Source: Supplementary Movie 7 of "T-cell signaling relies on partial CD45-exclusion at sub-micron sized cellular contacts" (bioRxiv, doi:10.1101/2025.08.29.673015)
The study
The authors add human primary CD8+ T cells to monolayers of human U-2 OS osteosarcoma cells and image the contacts that form, with or without the integrin ligand ICAM-1 and with or without a T-cell receptor (TCR) ligand.

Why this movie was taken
It is the overview of many T cells on targets carrying TCR ligand but without added ICAM-1 (Lo U-2 OS WT). The ligand is the bispecific protein N-Med ImmTAC, at about 1 per µm². Cyan: CD58-HaloTag (JF549) on the U-2 OS cells, at normal CD58 levels; CD58 binds CD2 on T cells, and its local accumulation is the authors' marker of close contact. Magenta: anti-CD45 antibody (SiR) on T cells, used as a surface marker. Tilted light-sheet microscopy (eSPIM), 37 °C, about one volume per 10 s. Upper panel xy, lower panel xz, described as maximum-intensity projections. Printed clock 00:00 to 05:00, taken as min:s. Scale bar 10 µm.

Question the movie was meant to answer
How do the T cells behave on these targets, and does CD58 distribution change where they touch, and if so when and where?

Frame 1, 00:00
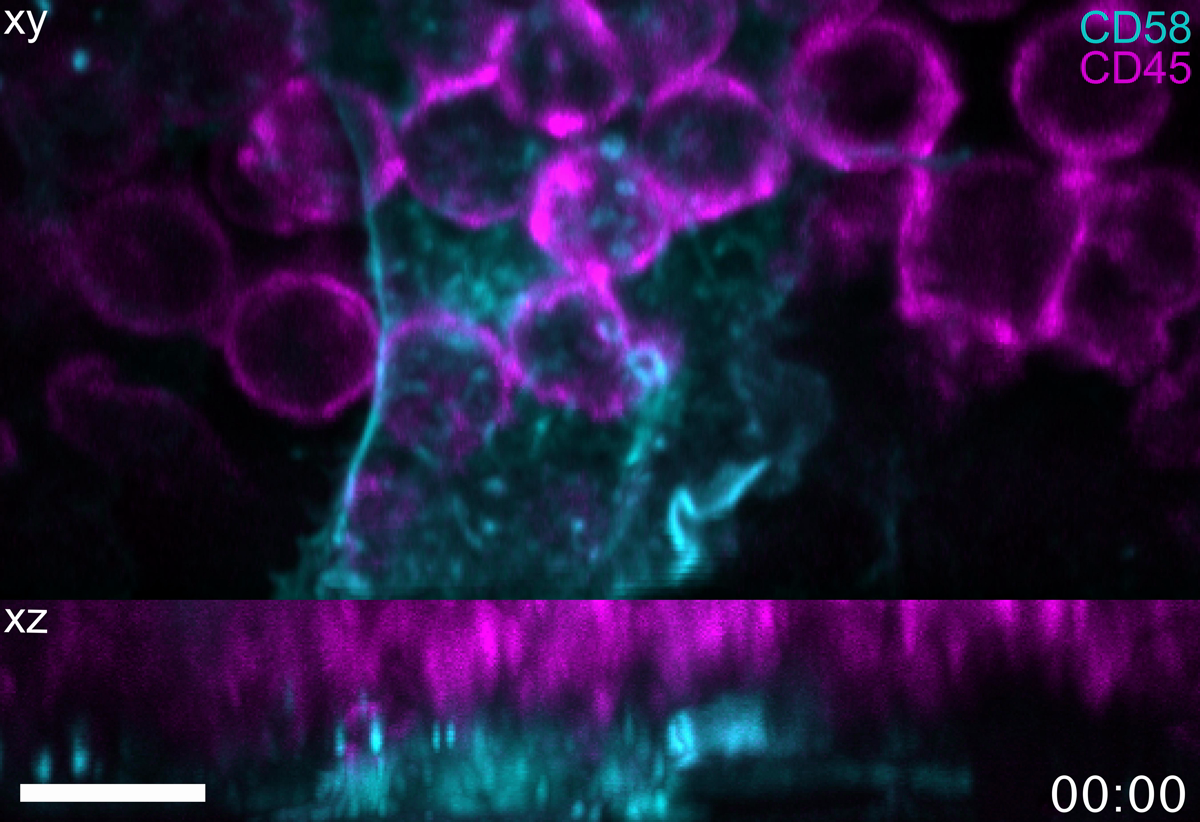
CD8+ T cells are settling onto a sheet of U-2 OS tumour cells, each testing whether the surface below carries antigen. To do so, a T cell must bring its membrane within about 15 nm of the target, close enough for the TCR to reach its ligand, here the ImmTAC at roughly 1 per µm². The glycocalyx and large proteins such as CD45 resist that approach. In other systems, T cells overcome it with microvilli and small adhesion pairs: CD2 binding CD58 spans a similar gap, so CD58 is trapped and accumulates where membranes come close, while CD45 tends to be excluded. LFA-1 binding ICAM-1 normally supports adhesion and spreading; without added ICAM-1, the movie asks how far CD2–CD58 and TCR engagement go alone.

At the start, most T cells are still round, about 8 µm across, with CD45 around their whole outline, and they lie crowded above the CD58-bearing layer in side view. CD58 is spread unevenly over the tumour cells, brightest along margins and upright folds, where membrane seen edge-on or doubled could account for it. A few spots lie within T-cell outlines, and a ring about 2 µm wide sits beside one T cell. These may be early close contacts, but tumour-cell protrusions or vesicles could look the same, and one frame of a projection cannot decide.

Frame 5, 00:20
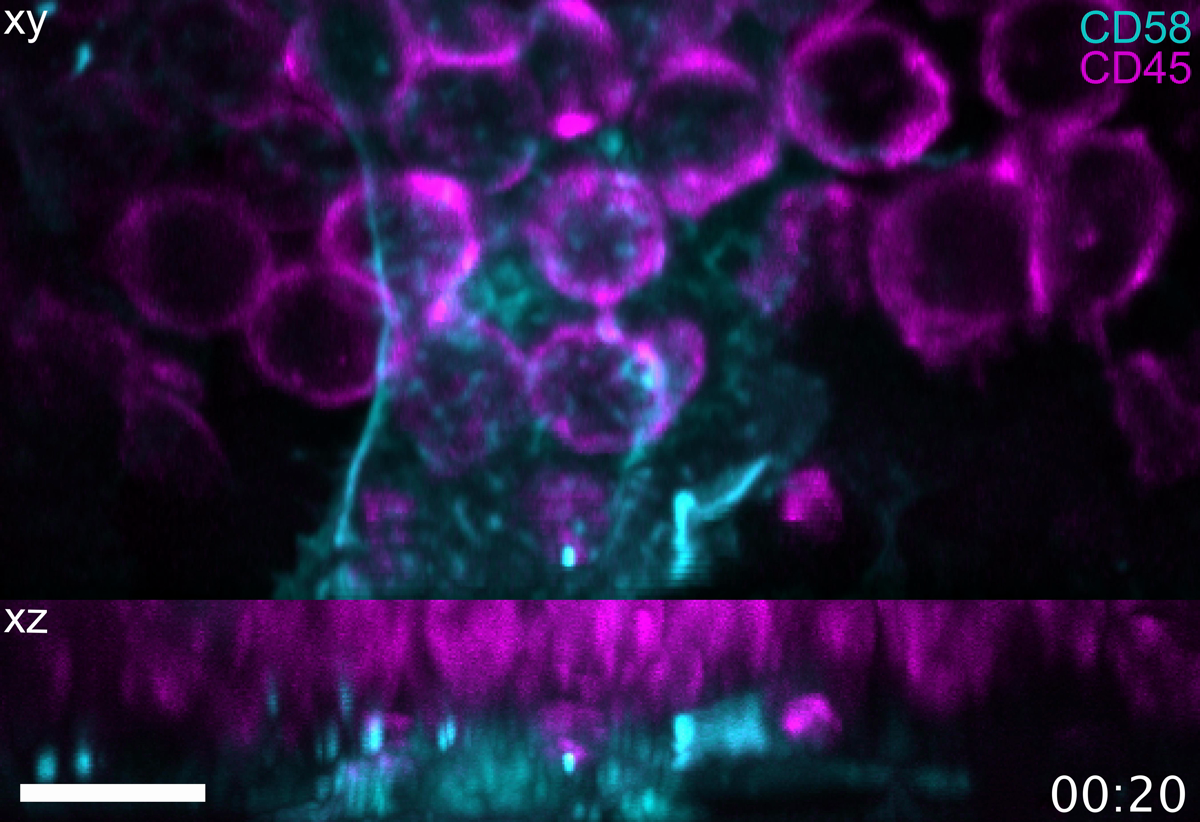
The T cells are still sampling the tumour sheet rather than spreading on it: several shift by about 1–3 µm in different directions while the tumour margin and upright fold hold still, so stage drift is not the cause. Whether they crawl, settle or are jostled by neighbours cannot be told yet.

The best contact candidate is the T cell landing low on the tumour cell. Its CD45-bearing surface becomes clear by 00:10, and at 00:20 a compact CD58 spot about 1 µm wide brightens directly beneath it in side view. This fits CD2 capturing mobile CD58 within seconds of touch, probably at a small protrusion, but a tumour-cell fold pressed up against the T cell could also brighten there, and it is seen in only one frame.

The earlier CD58 ring has collapsed into an irregular patch and arc along the T cell's flank as that cell shifts, so it now looks more like deformable tumour membrane or a changing contact than a stable ring-shaped junction.

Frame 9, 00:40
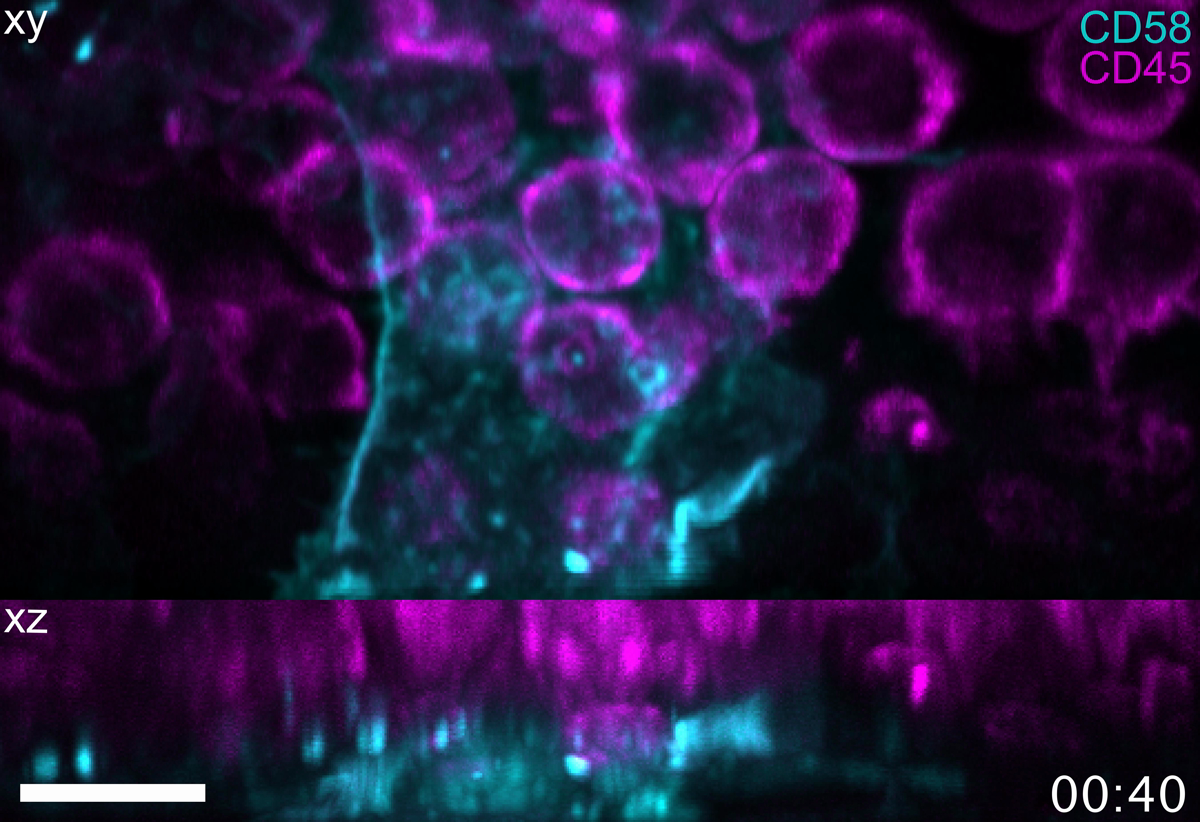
The T cells are still loosely held: in 20 s several travel roughly 5–6 µm across the tumour sheet and stay round, while the tumour margin and fold hold still. That is fast for crawling, so rolling or jostling by neighbours probably contributes. Such mobility fits adhesion lacking added ICAM-1, although this movie has no comparison.

The low T cell behaves differently. Its CD58 spot has now lasted through three volumes and nearly doubled in area, to about 1.3 µm wide, yet the cell body has shifted about 2–3 µm, leaving the spot at its edge. This favours a growing CD2–CD58 attachment the cell pivots around, but a tumour-cell fold could also stay put. A second, smaller CD58 spot brightens about 5 µm away at the edge of the volume, deep in side view, with almost no CD45 above it yet.

In a central T cell, a CD58 dot now sits inside a CD45 ring about 2 µm wide. That could be a close contact excluding CD45, or a protrusion seen end-on. The CD58 ring that looked broken up beside the same cell is distinct again, so it is more persistent than it seemed. The broader CD58 patch nearby mostly predates the T cell that moved over it, so it is weak evidence of recruitment.

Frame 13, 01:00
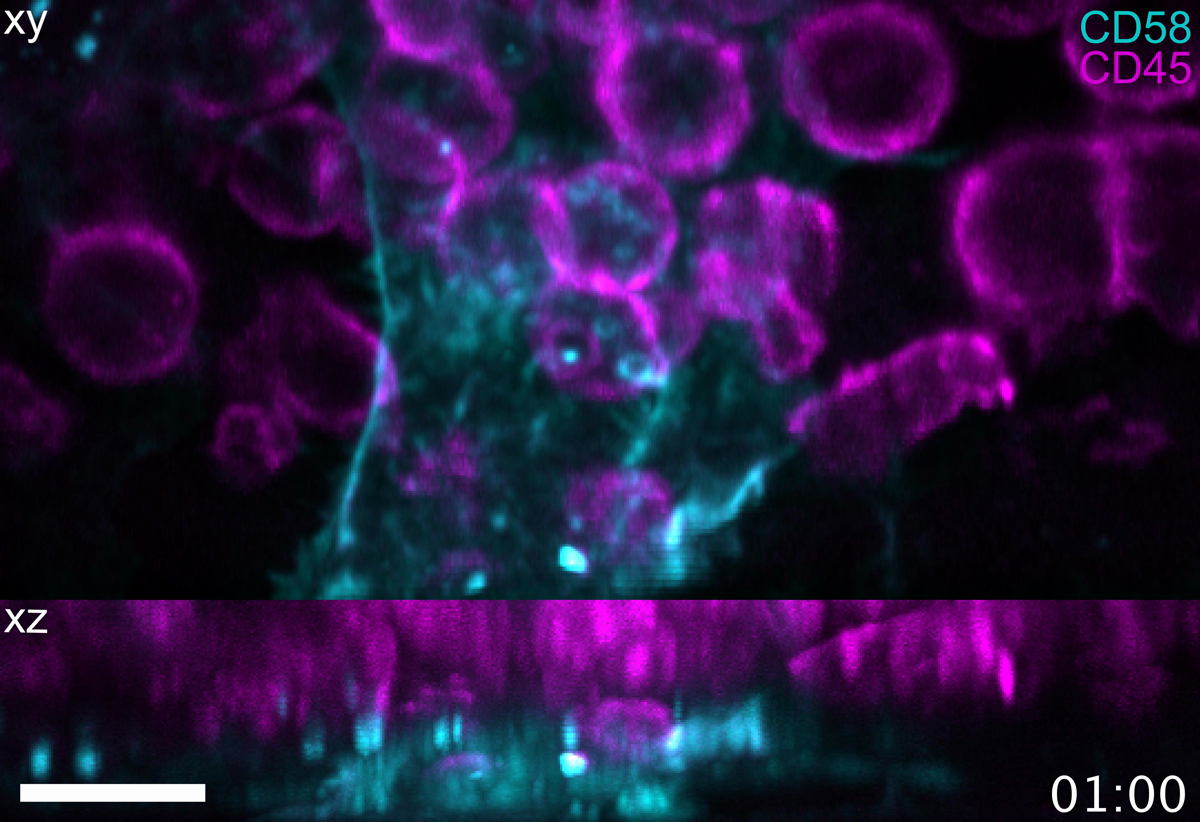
Several T cells are now shifting from passive, rounded settling to active shape change, probably actin-driven probing. One next to the central group, round at 00:40, spreads irregularly by 00:50 and by 01:00 has pushed out a blunt lobe about 3 µm wide over the tumour cell. Another, in the gap beyond the upright fold, appears elongated to about 12 µm, though part of that growth is the cell entering the imaged volume. A third docks against the tumour cell's free margin at 00:50 and presses along it, so the T cells also engage the tumour cell from its side.

In the central T cell, the CD58 dot brightens over successive volumes and stays inside the CD45 ring while the cell's outline changes, and a second, fainter CD58 ring appears beside it. CD2 capturing mobile CD58 would do this. In side view the dot also grows upward, from about 0.5 to 1.4 µm, so a tumour-cell protrusion indenting the T cell fits at least as well, and the two may coexist. The older CD58 ring persists at the cell's edge. The first low T cell's spot holds its place and keeps enlarging, and CD45-bearing membrane now covers the second, deeper spot. CD58 thus remains in small foci, with no broad synapse visible.

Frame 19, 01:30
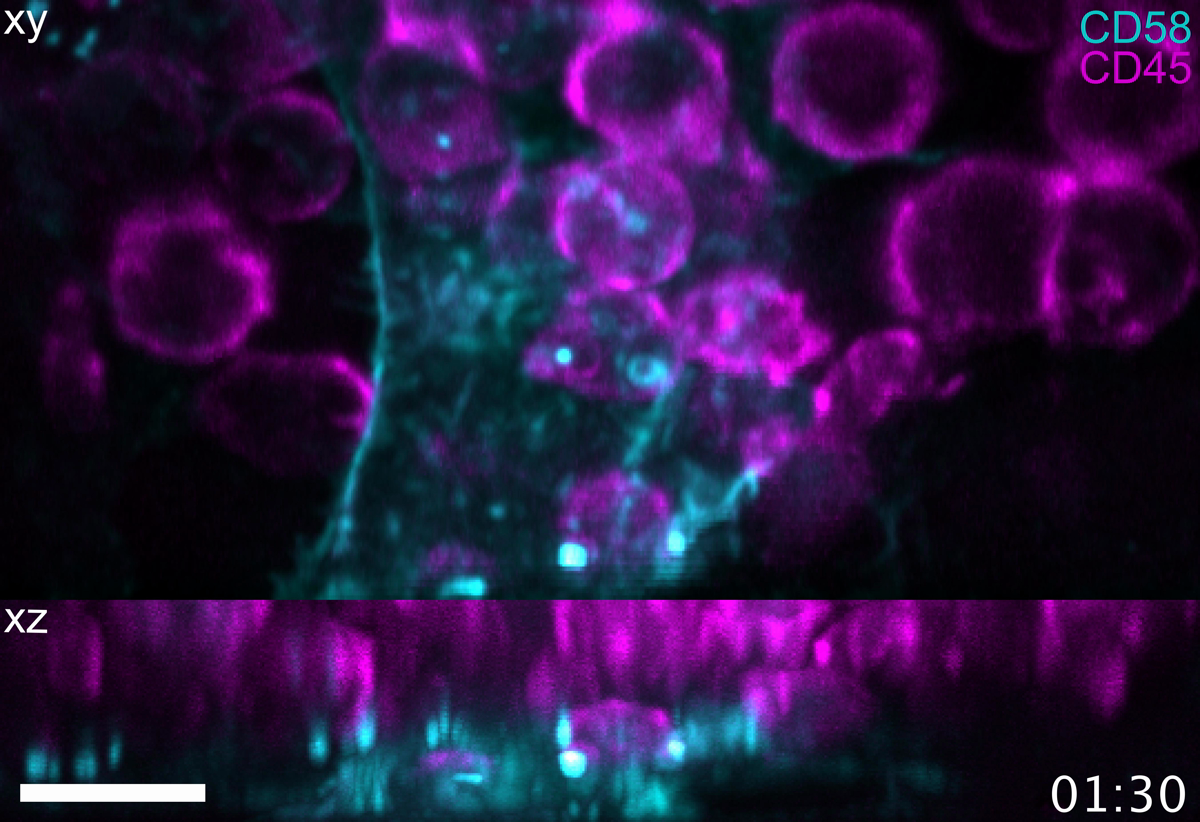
The tumour cell now gathers CD58 beneath a second low-lying T cell. In side view, the small CD58 spot under that cell's CD45-bearing cap broadens over successive volumes into a flat line about 2 µm wide. CD2 trapping mobile CD58 as a close contact widens would explain this shape better than an upright fold would, though the cell lies at the edge of the imaged volume. The first low T cell keeps its spot and gains another at its opposite edge by 01:20, but that one borders the fold, so it may be rearranged fold membrane.

Actin-driven probing probably continues: the lobed T cell narrows, then re-expands with a ruffled edge, while CD45-bearing membrane appears below it, reaching the fold by 01:30. The elongated T cell shortens, so its length was transient. Other T cells still drift 3–4 µm.

In the central T cell, the CD58 dot persists but now sits beside the CD45 ring, weakening my earlier CD45-exclusion reading.

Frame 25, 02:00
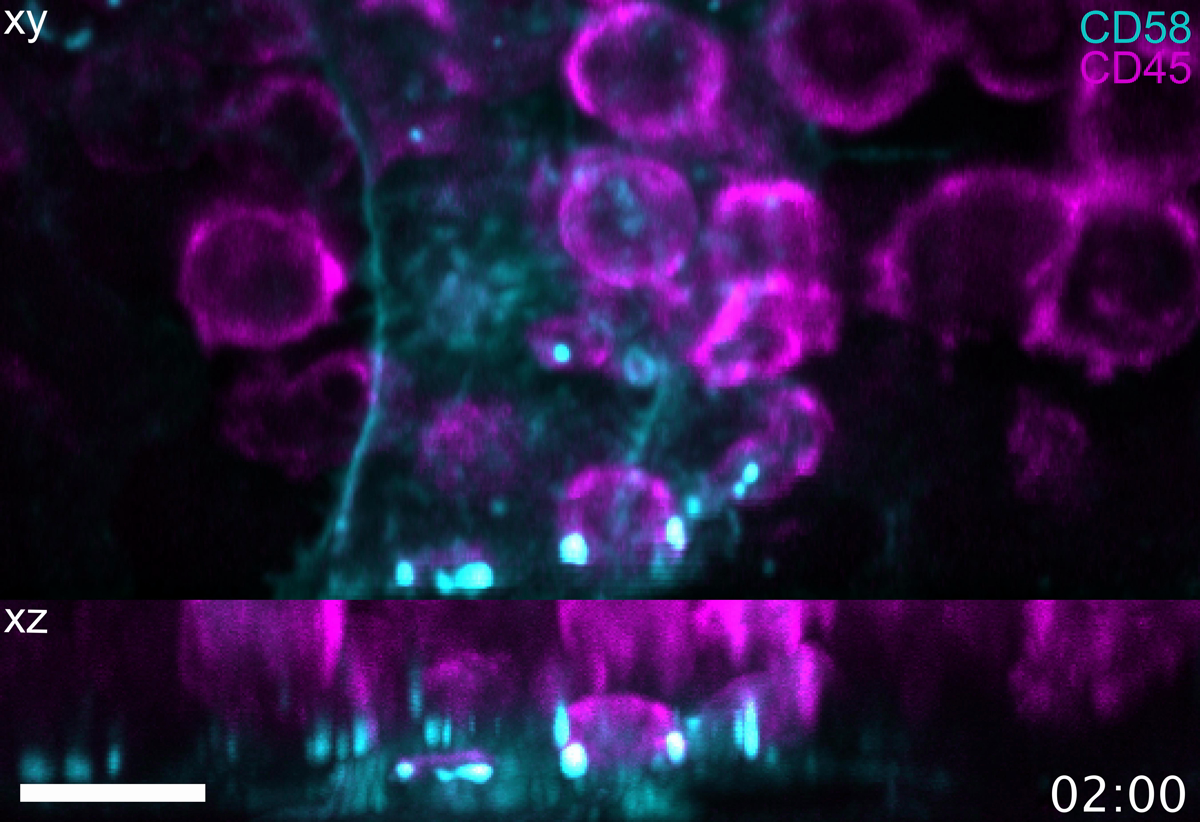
The tumour cell's CD58 and the low-lying T cells are now building wider contacts. Under the second low T cell, the CD58 line lengthens from about 2 µm to 3 µm by 01:50, and a separate CD58 focus appears that same volume under the far side of the same CD45-bearing cap, with about 2 µm of tumour membrane at background level between them. The contact thus reaches a span of over 5 µm by adding a new site as well as by widening the old one. CD2 probably captures CD58 at both sites as the T cell spreads, so contacts can grow without added ICAM-1. The cell is cut by the volume edge, so its full contact is unseen.

Near the fold, a T-cell lobe covers tumour membrane, and by 01:50 the fold's CD58 sheet has condensed into discrete foci. They stay tall in side view, so bundled fold membrane remains as likely as new recruitment.

The central T cell's CD45 outline withdraws from the CD58 ring, which persists on its stalk. This favours a tumour-membrane structure over a T-cell-maintained contact. The CD58 dot remains inside a CD45-bearing lobe and now extends about 2.5 µm upward in side view, as a drawn-out tumour protrusion would. Other T cells still drift, one by nearly 4 µm.

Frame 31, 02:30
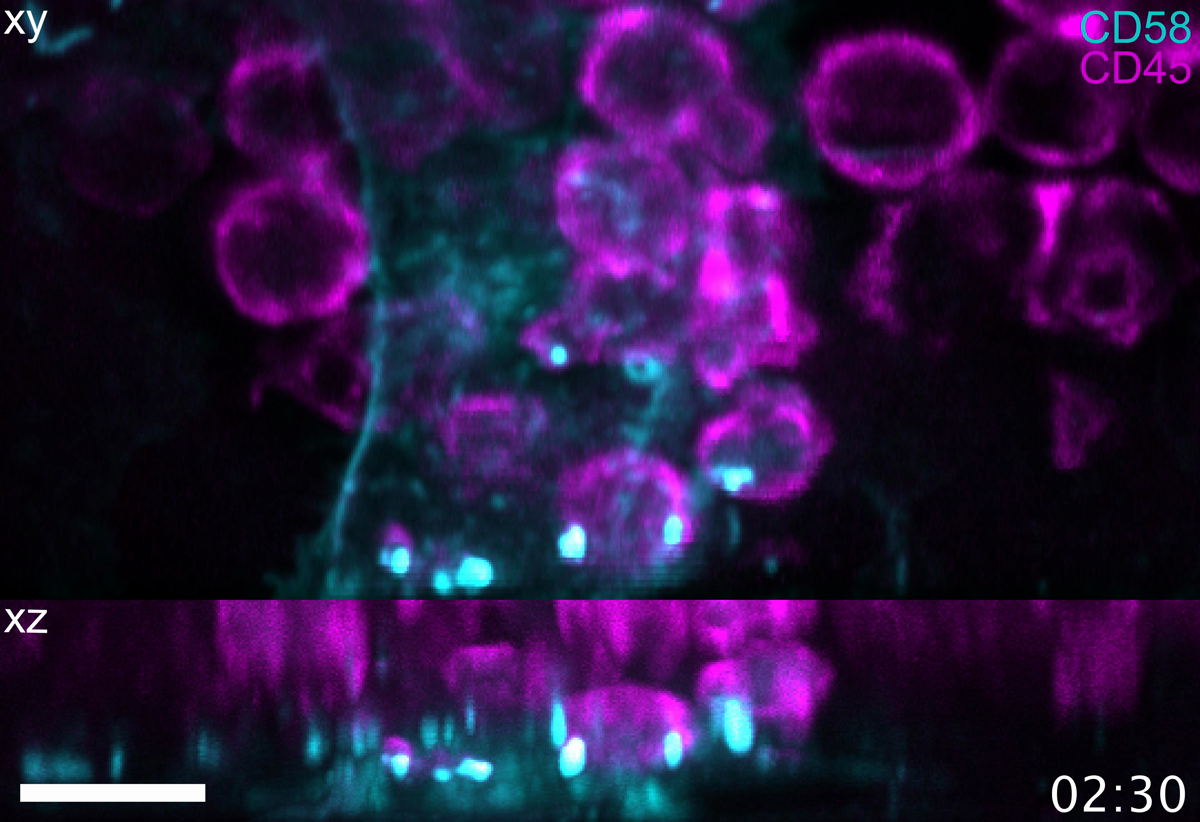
The T cell by the fold is now consolidating its hold on the tumour cell: its body, a teardrop tapering toward the CD58 foci at 02:10, fills out beside them by 02:20. By 02:30 it is round and lies over a brighter clump about 2 µm wide. Actin-driven contraction toward a CD2–CD58 anchor would explain this. Clustering within its outline makes contact more likely than a passive fold alone, but the clump is still tall, so gathered membrane may contribute.

Under the second low T cell, outward spreading has stopped: CD58 still marks two sites across just over 5 µm, the lone focus growing and the 3 µm line only beginning to split. CD45 changes more. It thins over the middle of the contact and by 02:30 is strongest over the CD58 at both ends, so the cell probably lifts or slips out of the volume between them while its membrane stays at the attachments. The first low T cell broadens, its two CD58 foci remaining at opposite edges. These could be a peripheral CD58 ring cut by the volume edge, as CD2 forms in other synapses, but separate attachments fit too.

The central T cell's CD45 membrane re-extends toward the persistent CD58 ring, suggesting renewed probing. The T cell docked at the tumour margin spreads over it onto the tumour surface.

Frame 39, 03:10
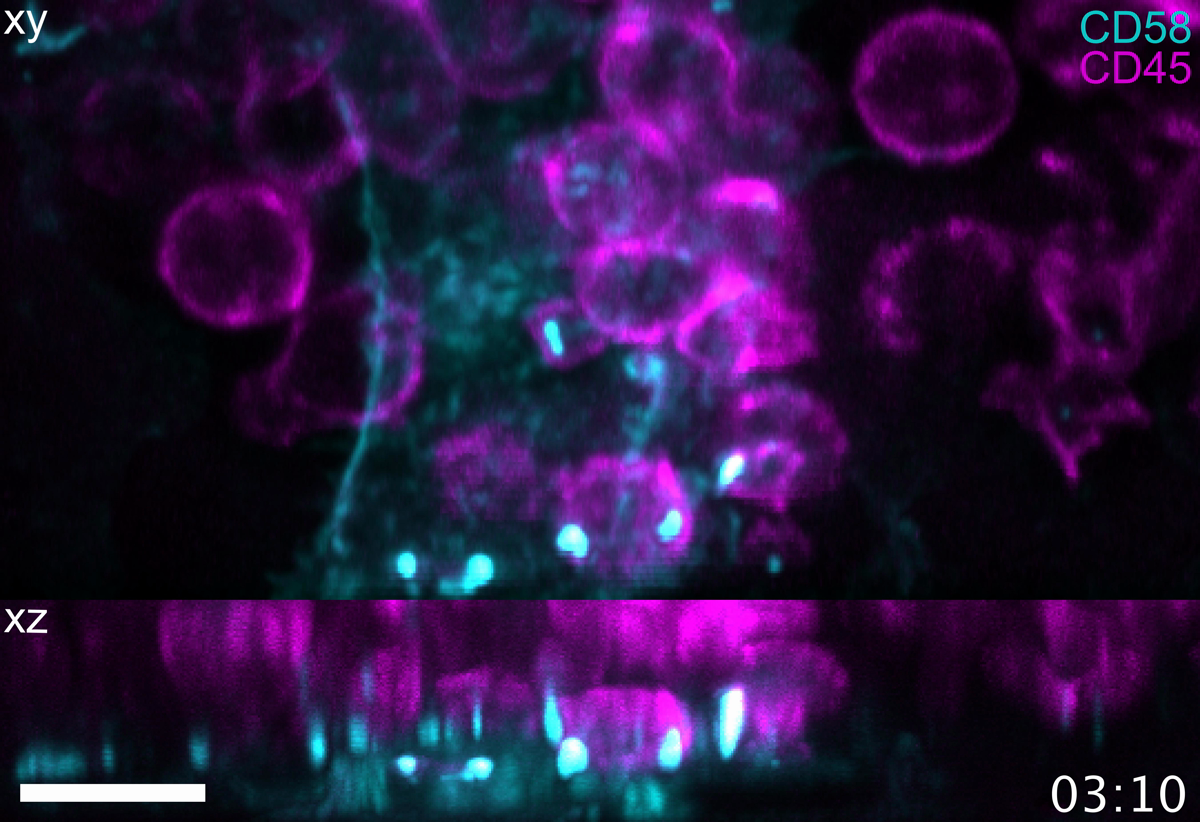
The T cells that have found a hold are now keeping CD58 in compact foci instead of widening their contacts. Under the second low T cell, the CD58 line, still about 3 µm long at 02:40, shortens to one compact end, leaving two foci about 4 µm apart joined by only a faint CD45 line. The first low T cell keeps its pair at constant size, but no CD58 arc links them, so separate attachments now fit better than the cut ring I suggested. CD2 retaining CD58 as the contact contracts is probable; the movie cannot show binding directly.

By the fold, the CD58 clump narrows into a bar at the T cell's edge, about 4 µm tall in side view, as the body shifts away. CD45 rises steadily over this bar, so T-cell membrane is probably wrapping gathered tumour membrane; CD45 exclusion, if present, is finer than this projection shows. The central CD58 dot lengthens, turns and reaches about 3 µm upward while a CD45-bearing lobe surrounds it. Both look like tumour membrane pulled or bundled by the T cell.

Elsewhere, the T cell lying over the tumour margin keeps its place and another throws out an angular, pointed lobe, while two round ones drift about 3 µm, still unanchored.

